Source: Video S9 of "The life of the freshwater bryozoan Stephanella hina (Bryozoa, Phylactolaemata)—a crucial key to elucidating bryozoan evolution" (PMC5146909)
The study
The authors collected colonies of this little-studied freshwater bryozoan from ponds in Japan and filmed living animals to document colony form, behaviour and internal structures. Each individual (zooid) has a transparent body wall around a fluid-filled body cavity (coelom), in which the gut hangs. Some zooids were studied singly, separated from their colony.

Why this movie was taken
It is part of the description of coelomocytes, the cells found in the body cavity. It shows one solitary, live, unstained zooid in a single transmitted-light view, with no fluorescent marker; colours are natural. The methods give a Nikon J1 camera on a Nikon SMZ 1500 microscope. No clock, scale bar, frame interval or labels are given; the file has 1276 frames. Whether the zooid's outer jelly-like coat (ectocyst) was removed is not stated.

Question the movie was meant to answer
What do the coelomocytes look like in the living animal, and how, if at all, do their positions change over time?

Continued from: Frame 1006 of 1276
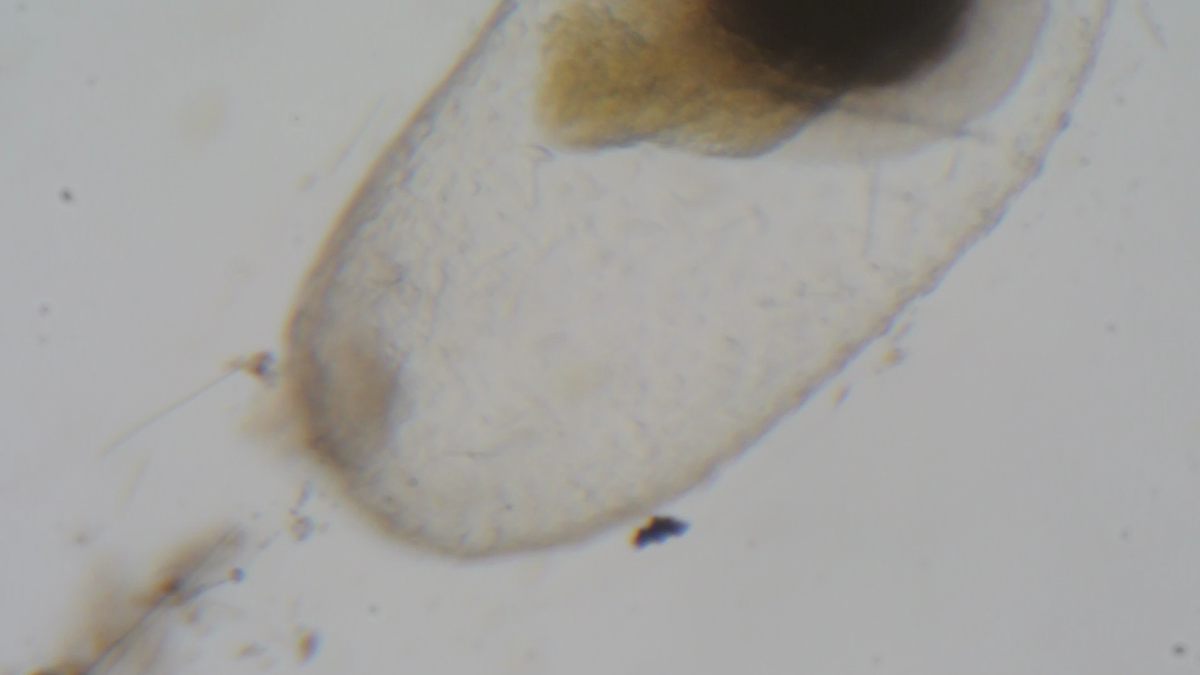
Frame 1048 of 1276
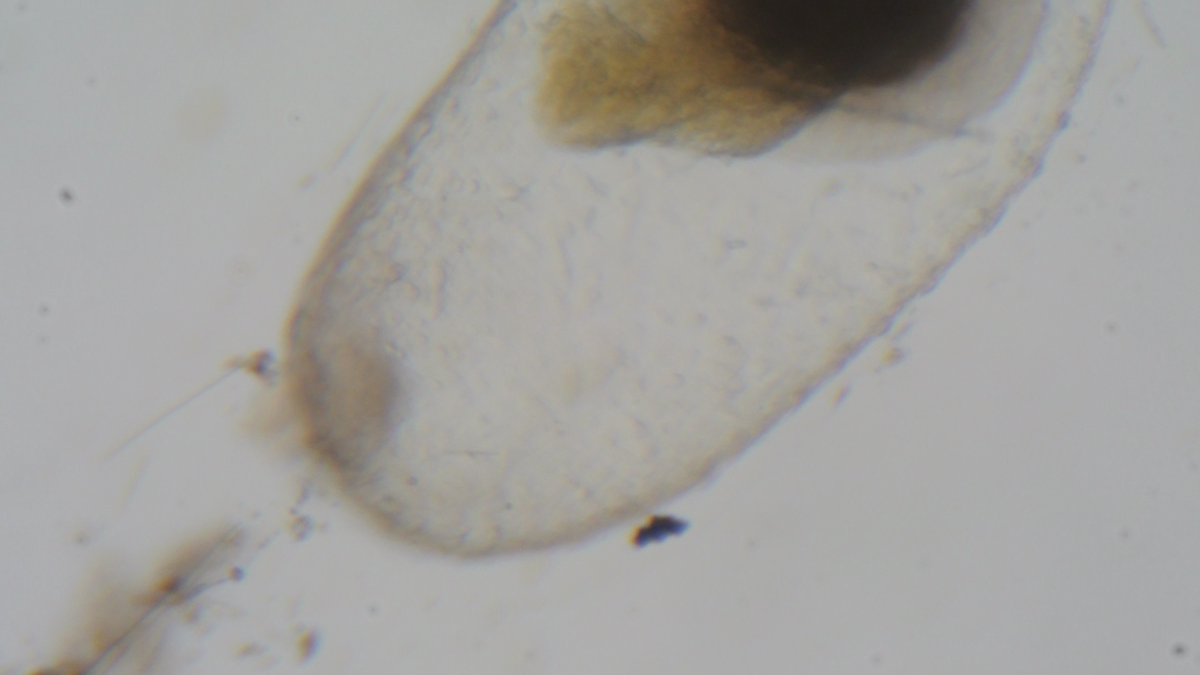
The coelomic current again carries long filaments, probably elongated coelomocytes, round the lower turn. A hooked body appears beside the dense patch's inner edge, and immediately afterward a long arc sweeps from there into the central cavity. These are probably one body, bent at this lower turn without touching the stomach and then opening, again favouring passive deformation. A slanted, double-lined body also enters the descent higher on the patch side, too far behind to be the same one. Slender, nearly upright bodies next occupy the central stream.

Meanwhile a short spindle crosses from the opposite-wall side toward the middle, drifting slightly away from the stomach. Fluid therefore probably also turns inward below the main crossing, at this depth or another. A compact dark knob in the descending stream becomes a narrow line, through unfolding or turning side-on, while a filament beneath the stomach creeps patch-ward and shortens.

Specks near the opposite wall and the short line at the closed end stay anchored, and gut and body wall hold still.

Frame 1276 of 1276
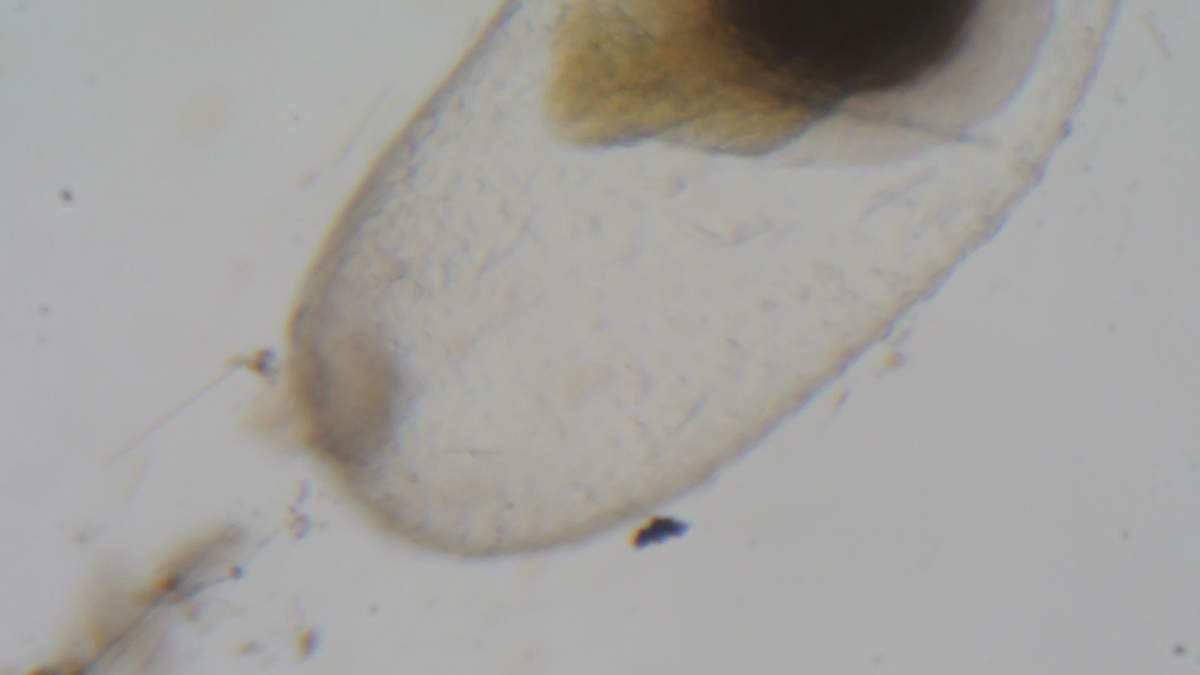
The coelomic current is still circulating as the movie ends, and it now spreads passengers that enter together onto different paths. Three long filaments, probably elongated coelomocytes, climb quickly through the central cavity. The leading one hooks below the stomach. The second tips crosswise into an open V that creeps patch-ward. The third sweeps toward the opposite wall, swings upright and stays nearly straight, then slows and probably tilts beneath the gut strand. Sharper bending on the tighter path again favours passive deformation in sheared fluid, though active bending is not excluded.

Short, thick bodies rise close to the opposite wall toward the strand, and slender marks cross the gut near it, so fluid probably flows between gut and wall too.

The stomach lobe has reshaped slightly without pumping, and the short line at the closed end remains anchored. Overall, the movie supports drifting coelomocytes alongside fixed wall-side bodies; cilia remain the likely but unseen driver.

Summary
In this solitary zooid, the coelomic fluid acts as a continuous circulating medium. Averaged over the whole movie, free bodies trace one loop: they cross beneath the stomach toward the patch side, descend that wall, turn beside the dense patch and across the closed end, and rise through the central cavity and along the opposite wall. Most of these directions recur from the first quarter to the last. A complete set of turns is visible by frame 364, the opposite-wall stream by about 394, and one filament can be followed along the outer route from the closed end to the gut strand at 985–1006. Long bodies take about nine file frames to travel their own length beneath the stomach, but only about five or six in the rising streams. Wall-side specks and a short line near the closed end stay anchored.

The whole zooid nods slightly at about frames 390–420 and leans a little toward the patch side by about 450. The brief lift of the dark mass in the kymograph belongs to this movement, because wall and strand move with it. The stomach lobe then pushes deeper (about 440–540) and partly relaxes. None of this is rhythmic, and the circulation continues through frame 1276. Bundles of peritoneal cilia circulate the fluid in phylactolaemates (PMC7317743) and are the likely but unresolved driver. Repeated frames and the missing timescale prevent true speed estimates.

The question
The movie answers this partly. Position change is clear: free bodies in the coelom travel long distances along recurring paths, while wall-side bodies stay put (frames 40, 244, 364, 418, 1006, 1276). Shared routes, and speeds that depend on place rather than on the individual, favour drifting in a current, although self-propulsion is not excluded.

Appearance is less certain. The mobile bodies are pale and slender: short spindles and rods, and long filaments that often show two parallel edges when crosswise (583, 718, 952). Some look hooked, arched or compact, partly through orientation and focus. No nucleus or other cell detail is resolved, so these may be elongated coelomocytes, sperm or other free bodies. The anchored specks may be attached coelomocytes or wall tissue.

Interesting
1. Long bodies that look like single lines while rising become double lines when they turn crosswise, at nearly the same length (352–358, 571–583, 709–718, 931–952). They are therefore not folded in half by the turn; they may be flat ribbons, or pairs of strands joined at one end. I am fairly confident that the length is kept, but not which structure is right. Sampling coelomic fluid for high-magnification imaging, nuclear and flagellar staining and electron microscopy would test cell, sperm or parasite identity.

2. Some bodies really do hook or arch beneath the stomach and straighten downstream (361–370, 604–631). Flexible bodies could buckle in slowing flow and be pulled straight as it speeds up. I am moderately confident. Imaging inert beads and isolated bodies at high speed, in still and flowing fluid, would separate passive from active bending.

3. The gut and trunk shift between about frames 390 and 540 while transport persists before, during and after. This suggests slow muscle or whole-body movement superimposed on a flow with another driver. The shift is clear, its cause is not. Muscle relaxants, cilia inhibitors and particle tracking could separate the two.

